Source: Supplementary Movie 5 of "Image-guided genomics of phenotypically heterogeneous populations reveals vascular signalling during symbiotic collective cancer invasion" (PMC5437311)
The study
The authors film H1299 human non-small cell lung cancer cells invading a 3D matrix from spheroids. They use a photoconvertible fluorophore to mark chosen living cells, sort them, and grow separate lines from cells at the front of invading chains ("leader") and cells behind them ("follower"). They then compare the two lines alone, mixed, or in conditioned media.

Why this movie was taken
It shows the purified follower line plated by itself on a flat 2D surface, with no leader cells, as the comparison for co-culture; in 2D, single cells and cell-cell contacts are easier to see than in spheroids. The cells carry Dendra2 with a palmitoylation tag that targets it to the plasma membrane (green, unconverted form); there is no separate nuclear marker. Single panel, live confocal imaging begun six hours after plating, one image every 10 min according to the caption. No clock is printed and the total duration is not stated; some of the file's frames are repeats. Scale bar 31 µm.

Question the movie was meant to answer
How do follower cells behave and move when plated alone in 2D?

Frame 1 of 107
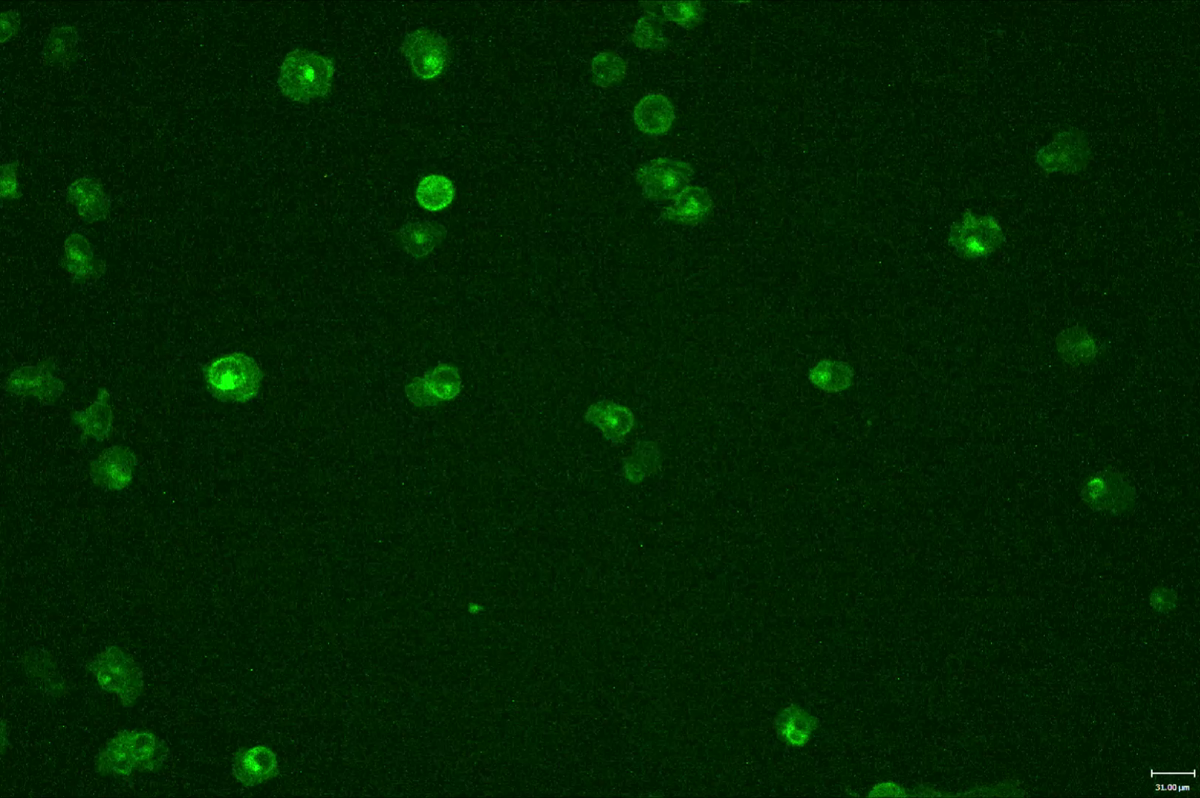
These are purified follower cells from the H1299 lung cancer line, plated sparsely on a flat surface without leaders. To move, such a cell must attach through integrins, push out actin-driven lamellipodia on one side, and contract its rear; when it meets a neighbour, it can adhere, slide past or retreat. The experiment asks how much of this followers do by themselves, and whether they stay single or gather.

Palmitoylated Dendra2 marks the plasma membrane. Most cells also hold a bright patch beside a darker, probably nuclear, area; this is probably the Golgi and recycling endosomes, through which palmitoylated proteins cycle in other cells. Differences in brightness between cells probably reflect both expression level and how thick or rounded each cell is.

About six hours after plating, the cells have attached but are only modestly spread, most being roughly 25–40 µm across. Many have a compact body with a thin skirt or a lobe to one side, and a few have ragged or pointed protrusions, so some asymmetry exists, but few are clearly elongated. Two cells, one bright and one a fainter disc above the larger pair, are smooth and round; they could be weakly attached, entering mitosis or dying. Most cells stand alone, with a few touching pairs, leaving ample free surface. One frame cannot show whether these protrusions drive migration.

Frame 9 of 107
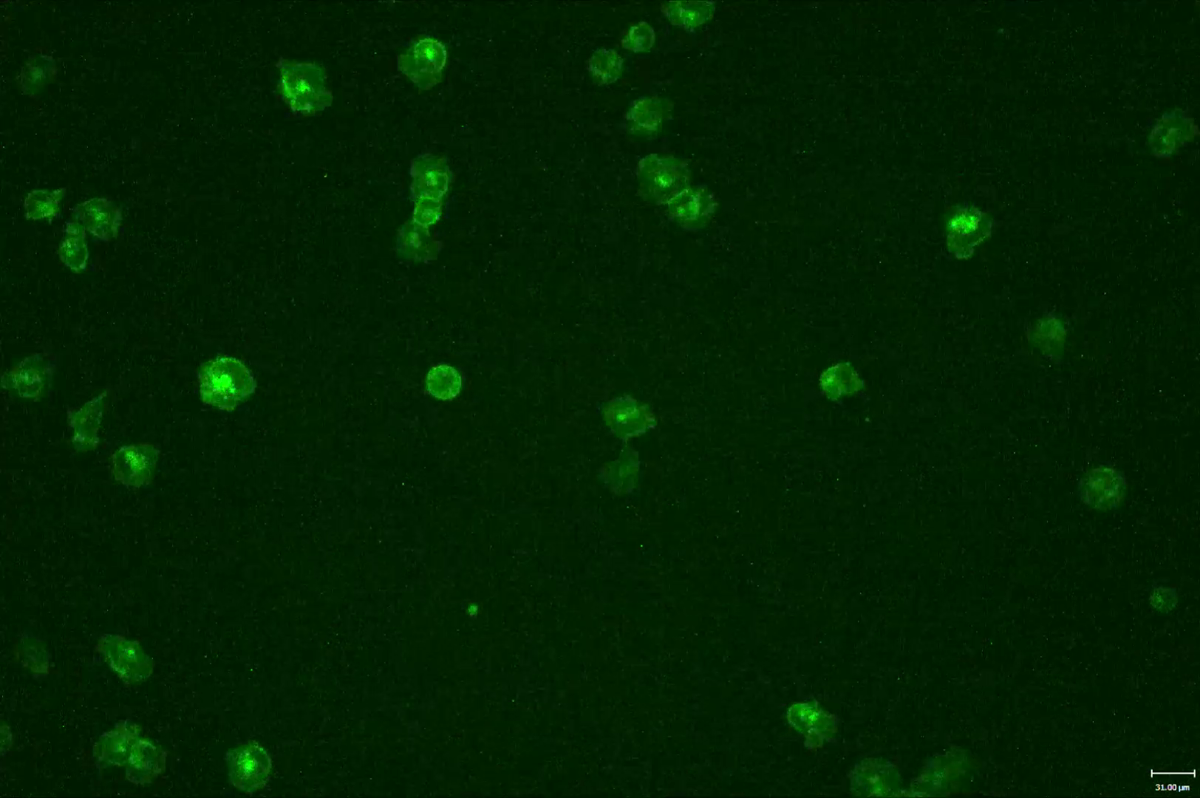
Followers proliferate without leaders: the bright, smooth, round cell flagged earlier was in mitosis. It pinches into a dumbbell by cytokinesis, then its daughters begin to flatten. One lies between its sister and the neighbour, so this three-cell chain arises partly through division rather than by cells gathering. The fainter disc above the larger pair gives way, within about one image, to two overlapping bodies, so it too probably divided. A third cell, lobed at first, has retracted its skirt into a smooth sphere, probably entering mitosis by disassembling adhesions and stiffening its cortex, although detachment is possible.

Between divisions, most followers reshape their edges but travel little, which suggests protrusions that are not stabilised in one direction. This is not universal: one cell near the right edge covers roughly 75 µm in about an hour, and another moves fully into view on the left, so some can polarise and crawl alone. Contacts vary too. One tight pair stays joined, while two cells on the left touch, part and touch again, suggesting weak early adhesion there.

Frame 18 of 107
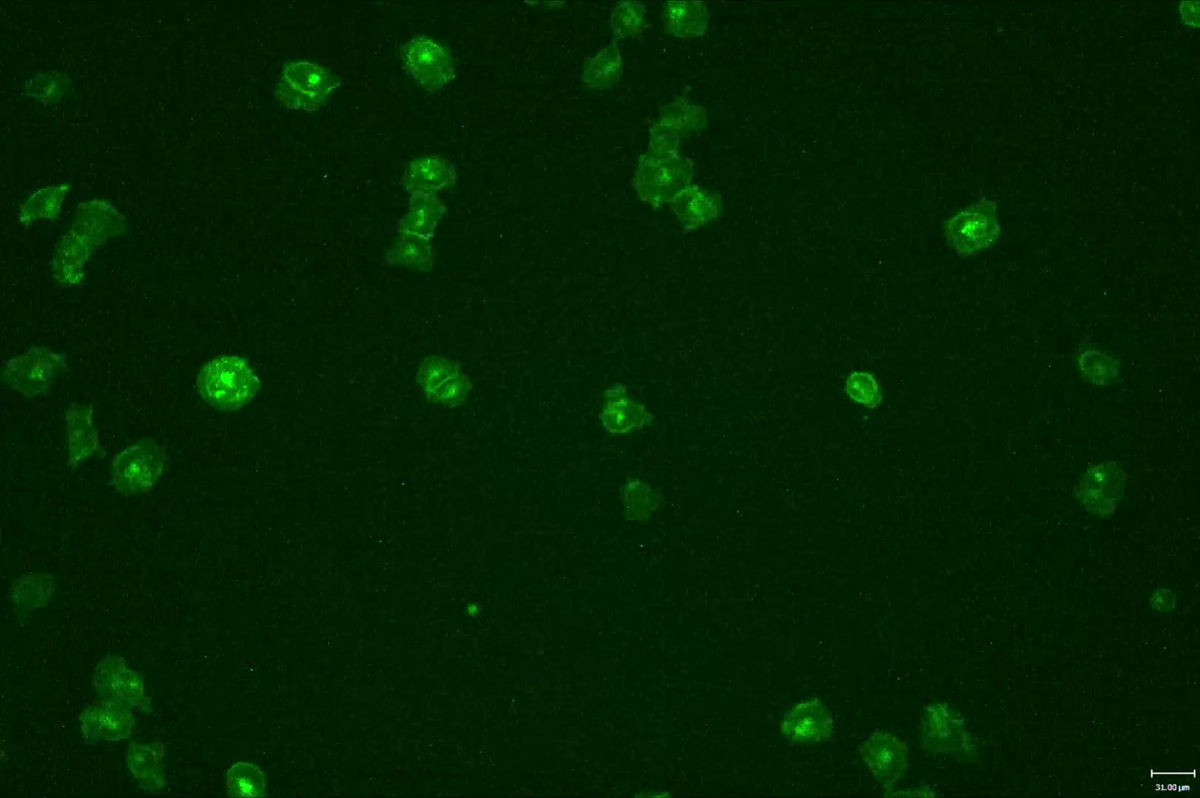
The round follower left of centre was in mitosis: it cleaves into two small spheres, whose daughters then flatten and stay pressed together along a bright, straight interface, where two membranes lie side by side. The daughter in the earlier chain has also spread while still touching both neighbours, so cell-cell contact survives re-spreading here.

Contacts also form by short-range movement. Near the top, the two overlapping faint cells, probably sisters from the earlier disc, extend down onto an existing pair and make a longer chain. At the lower left, a single cell reaches a pair, while the pair's other member edges away. The linked central pair separates after its dimmer partner rounds up, re-spreads and briefly touches again. Follower adhesion is therefore variable, probably a balance between junction strength and contractile pull.

Most isolated cells remain nearly in place despite active edges. One on the right has drawn in its skirt and become a smooth oval, perhaps preparing to divide, though this could be transient retraction.

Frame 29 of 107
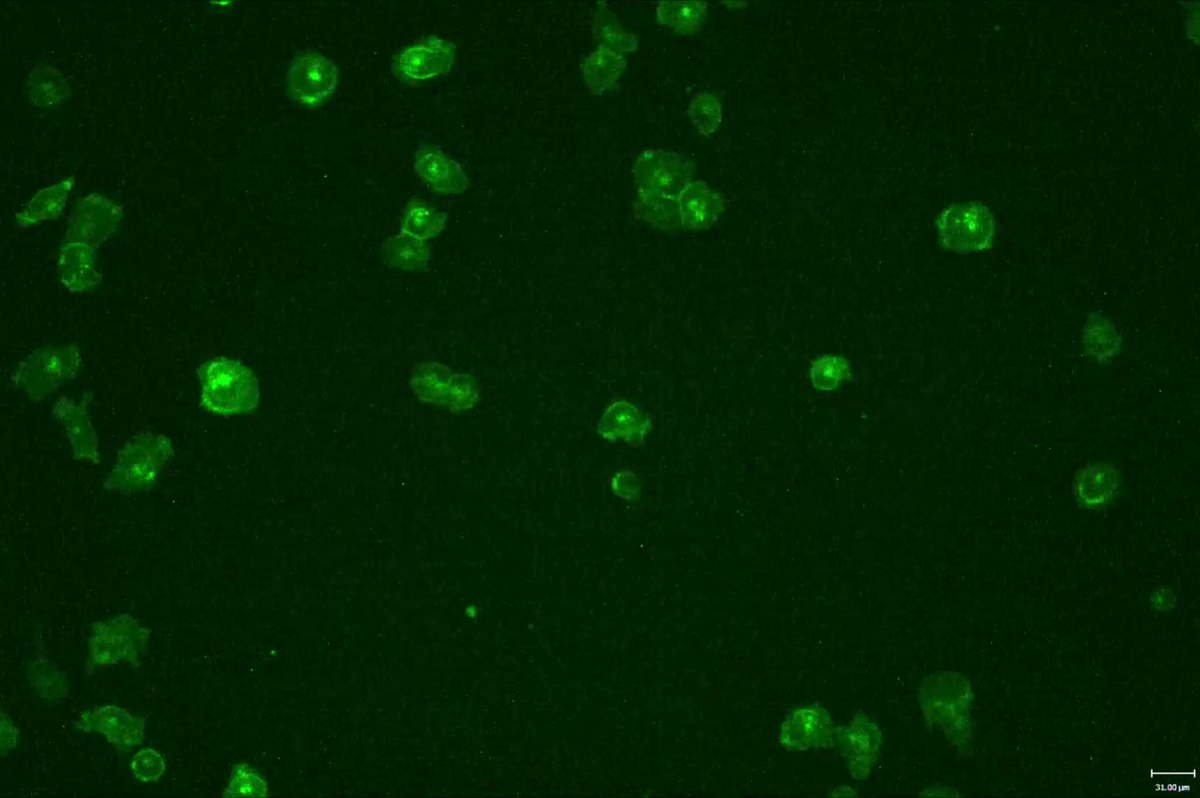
Followers can crawl alone, but in short steps. The smooth oval cell on the right did not divide, so its rounding was transient retraction. It pushes out a lobe on one side, elongates, draws in a thin tail and becomes compact again about 25 µm away. A faint cell on the far left travels roughly 60 µm, mostly late in the interval, trailing a wisp of membrane. Both look like a lamellipodium-led advance followed by rear contraction, with polarity soon lost in the first.

Contacts keep turning over, even between sisters. The upper cell leaves the three-cell chain, parting from its own sister, and one of the two faint probable sisters withdraws from the larger cluster while the other stays in it. The lower-left pair overlaps, stretches and separates. Meanwhile two cells near the bottom right come into contact. The central daughters remain joined, and the larger cluster tightens into three cells with bright shared borders, so some junctions persist while others probably yield to contractile pull.

The small lower-left cell rounds into a smooth ring, possibly before mitosis.

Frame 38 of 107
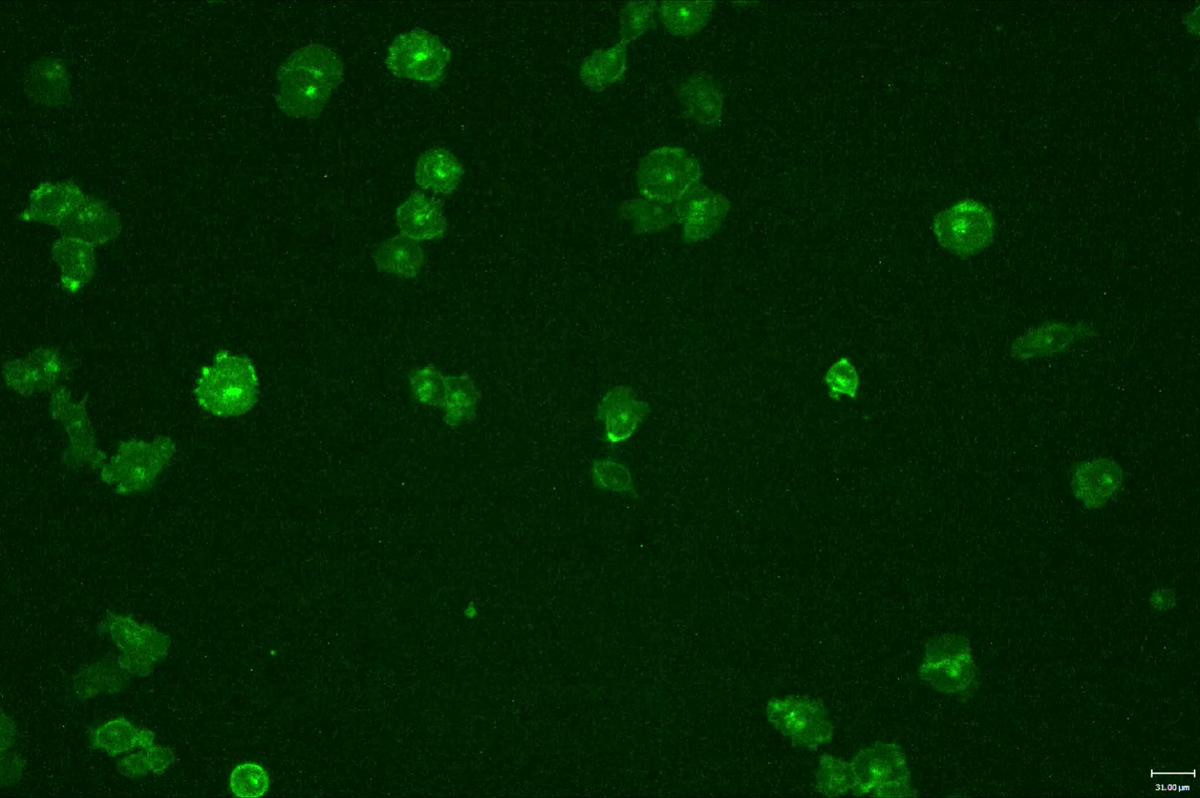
The followers keep dividing: the lower-left ring was mitotic. It stays round for several frames, then becomes two small, lobed cells side by side against a neighbour. A cell at the bottom edge has now rounded into a smooth ring, probably entering mitosis.

Between divisions, single cells still move in short bursts. The faint cell on the right elongates and advances about 35 µm, leaving a tapered rear, then nearly stops. The tailed cell at the lower right draws in its tail as a thin lamella opens on the opposite side, consistent with front protrusion coupled to rear contraction. The small bright cell right of centre instead shrinks in place, leaving short spikes that are probably retraction fibres still attached to the surface.

Contacts are reversible. The upper cell rejoins the three-cell chain, and a loner joins the left pair, while the lower-right pair separates and one partner meets a different cell. Small groups therefore form without leaders, but their membership keeps changing.

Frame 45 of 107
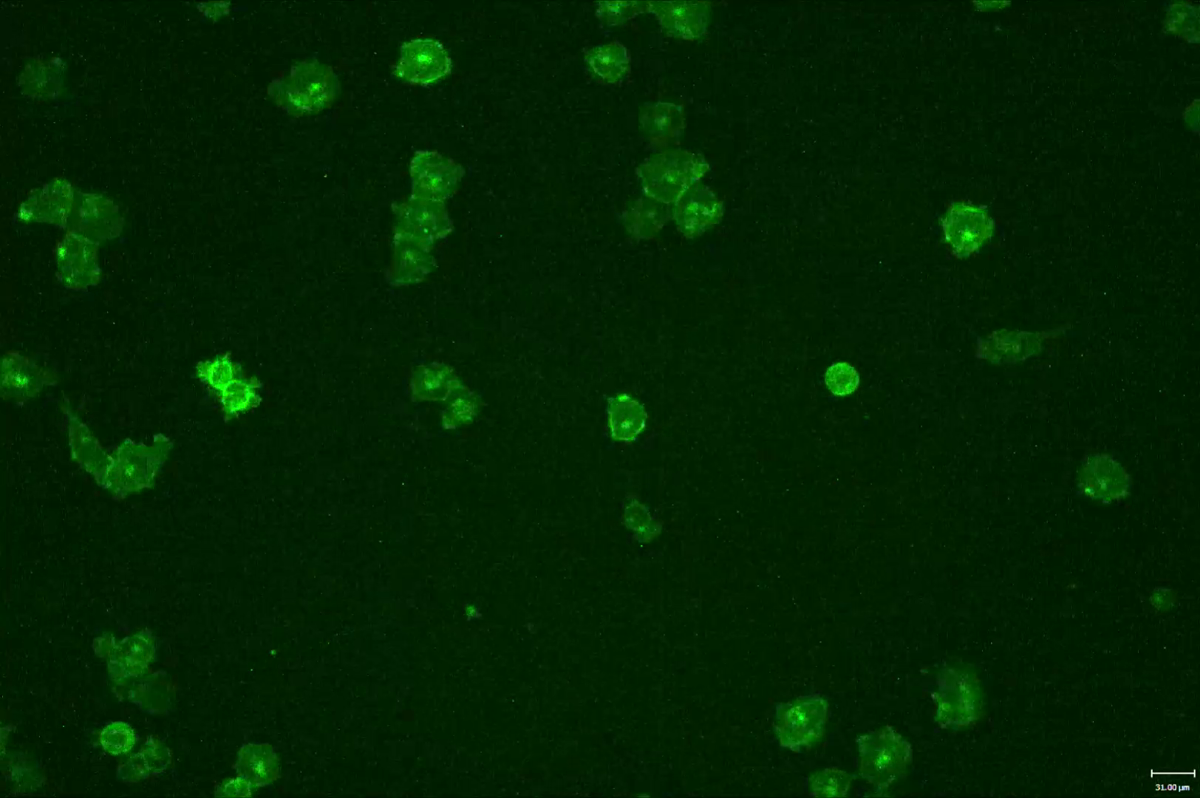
Division remains the most striking activity of these leader-free followers. The large isolated cell on the left draws in its ragged skirt over a few frames, becomes a smooth sphere, and is cleaved by cytokinesis within about one frame. Its daughters stay touching and quickly throw out ruffles or blebs, probably as the stiff mitotic cortex relaxes and adhesion restarts. The bottom-edge ring was also mitotic and now gives two re-spreading cells. The small spiky cell right of centre has become a stable sphere, so its retraction fibres probably marked mitotic entry. A lower-left cell rounds too, while staying beside its neighbours.

Some contacts strengthen: in the upper three-cell chain, narrow contacts widen into broad, straight interfaces as the cells flatten. Others turn over. A faint cell crawls about 30 µm to reach the larger cluster, making four, while the thinly linked pair at the top and the lower-right pair separate. The tailed cell on the right advances another 25 µm or so with its tail still behind it, showing some persistence.

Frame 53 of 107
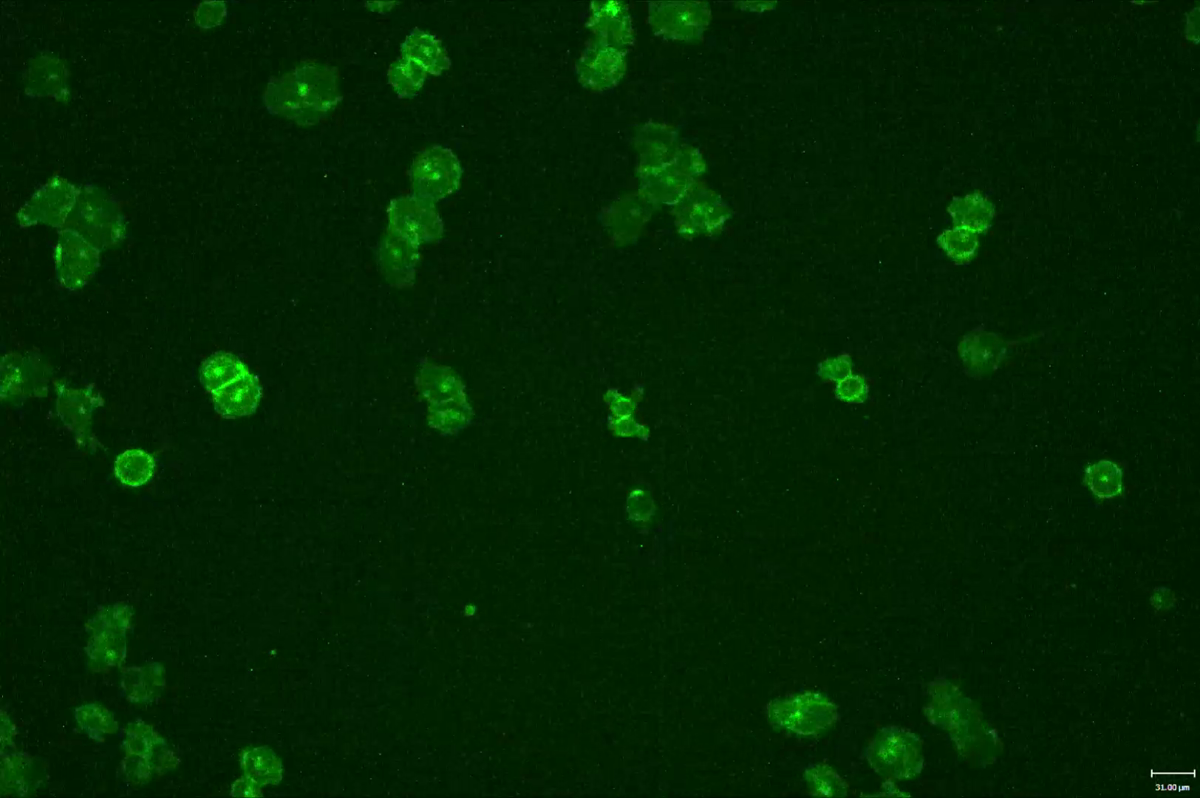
A burst of mitosis now dominates the follower culture: five cells complete cytokinesis in this short interval. The stable sphere right of centre and the lower-left round cell divide first. The central cell, the upper-left bright cell and the spiky upper-right cell then round into smooth spheres and split, their daughters soon growing lobes and ruffles. Two more cells have rounded, probably for mitosis. This clustering may reflect partial cell-cycle synchrony from plating, or chance.

Division also tests adhesion. The left sister pair re-spreads into a broad, straight, bright interface, whereas the lower-left sisters part, one staying with its neighbours. On the left, a rounding cell reduces a broad contact with its elongated neighbour to a thin membrane tether, probably because contraction outpaces junction release. At the top, the cell that had lost its partner is met by another extending down from the edge of the field.

The tailed cell on the right moves only about 15–20 µm and becomes compact with its tail still attached, so its persistence fades.

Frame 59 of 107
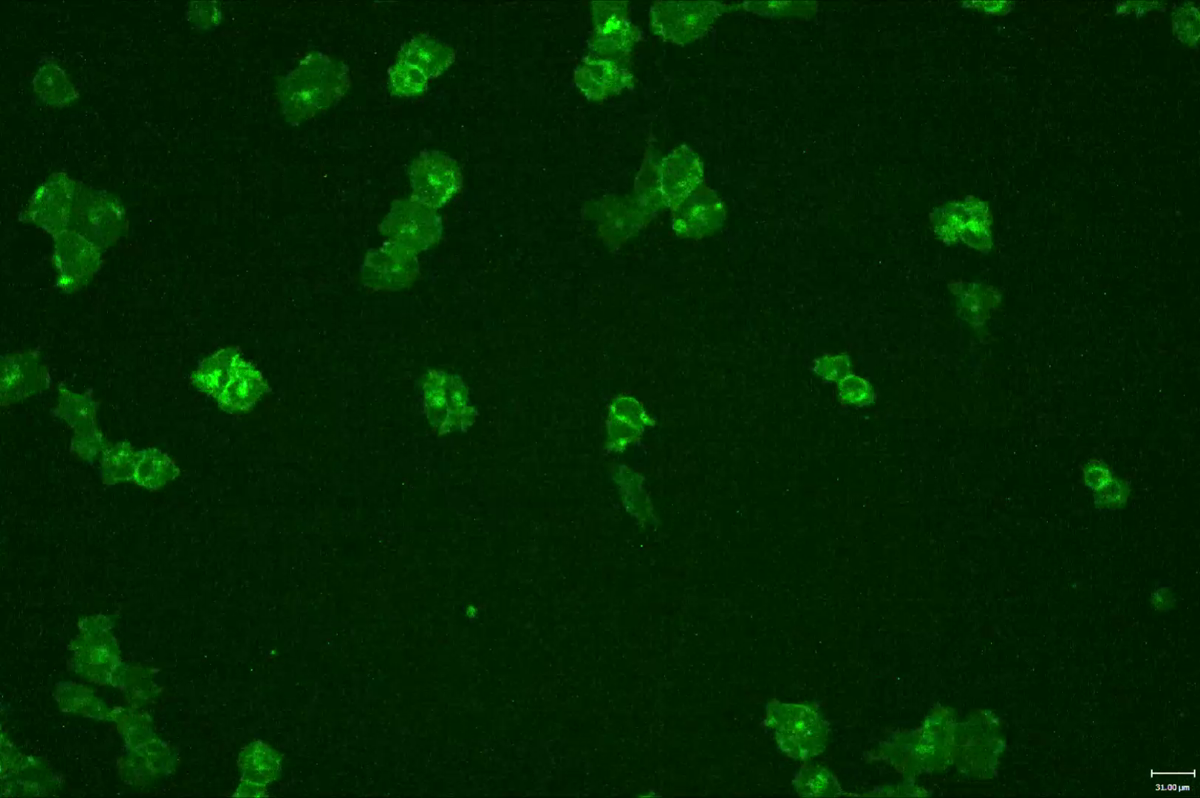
The culture is moving from mitosis back to re-spreading, and its contacts are growing as it does. Both rounded cells were indeed mitotic. The left one elongates and cleaves first, and the right one divides about one image later, each leaving adjoining daughters that flatten and put out lobes. On the left, the elongated neighbour reaches down and one daughter spreads toward it, so the contact thinned to a tether at mitosis widens again.

Spreading also joins separate cells. The lower-left cells link into a loose chain, and at the bottom right a broad faint cell meets its neighbour, giving a small cluster. This needs only short-range protrusion. Yet interfaces remain mobile: the left sisters' straight border becomes crooked beneath bright folds, probably ruffles or overlapping membrane.

The tailed cell on the right loses its tail and moves about 35 µm at a steep angle to its former axis, stopping short of a sister pair. It has probably built a new front, so its speed recovers but its direction does not persist.

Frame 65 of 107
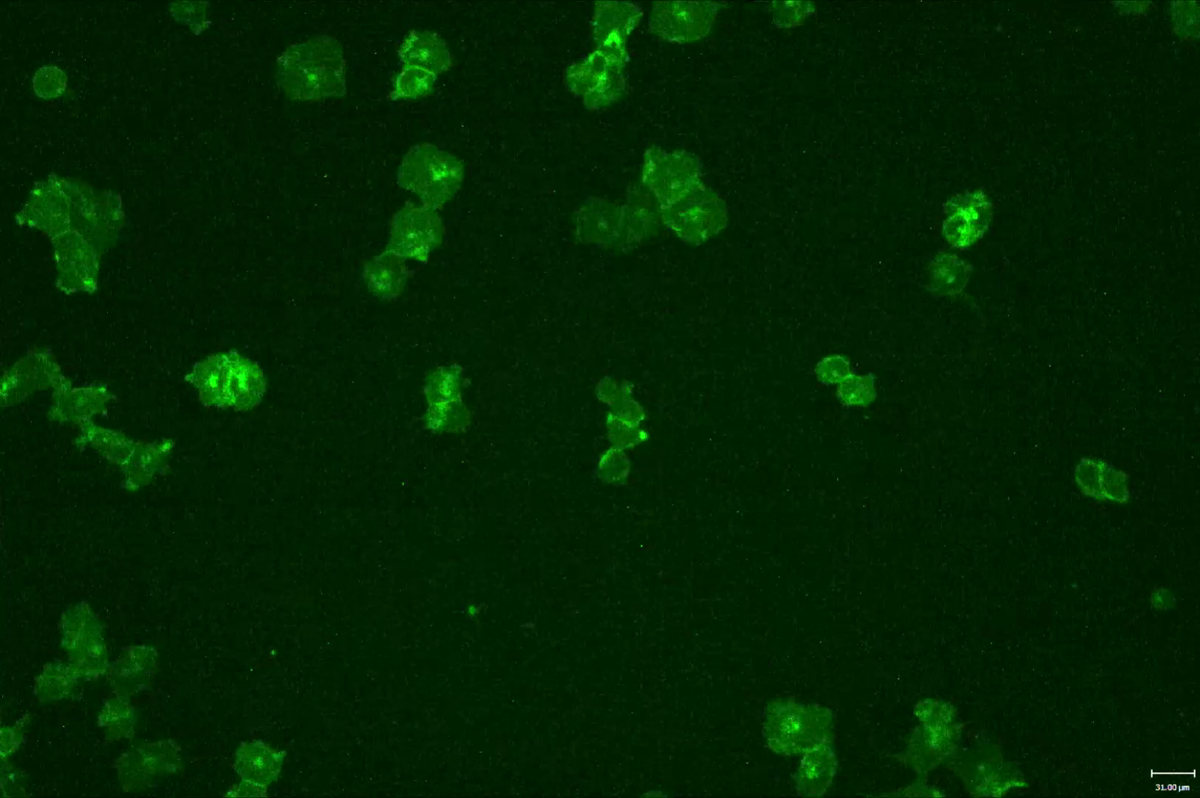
Leader-free followers now gather through short approaches and re-spreading, with no new cytokinesis evident. The tailed cell on the right goes another 25–30 µm, tail behind, and reaches the edge of the sister pair it had stopped short of, so its new front persists. The elongated cell below the central pair rounds into a small ring, briefly spreads, and settles against the pair; because it re-spreads without dividing, this looks like contraction during repositioning. On the left, an edge cell extends toward its neighbour, lengthening that chain.

Re-spreading also builds contact: the far-right sisters quickly flatten along a broad, straight interface, probably as adhesion replaces mitotic cortical tension. Elsewhere contacts shrink. The upper chain's lowest cell throws out a wide lamella, then withdraws it within about a frame, and its junctions narrow. The thin tether at the top is lost, and the lower-left chain loosens.

The isolated upper-left cell has become smooth and round, either before mitosis or in transient retraction.

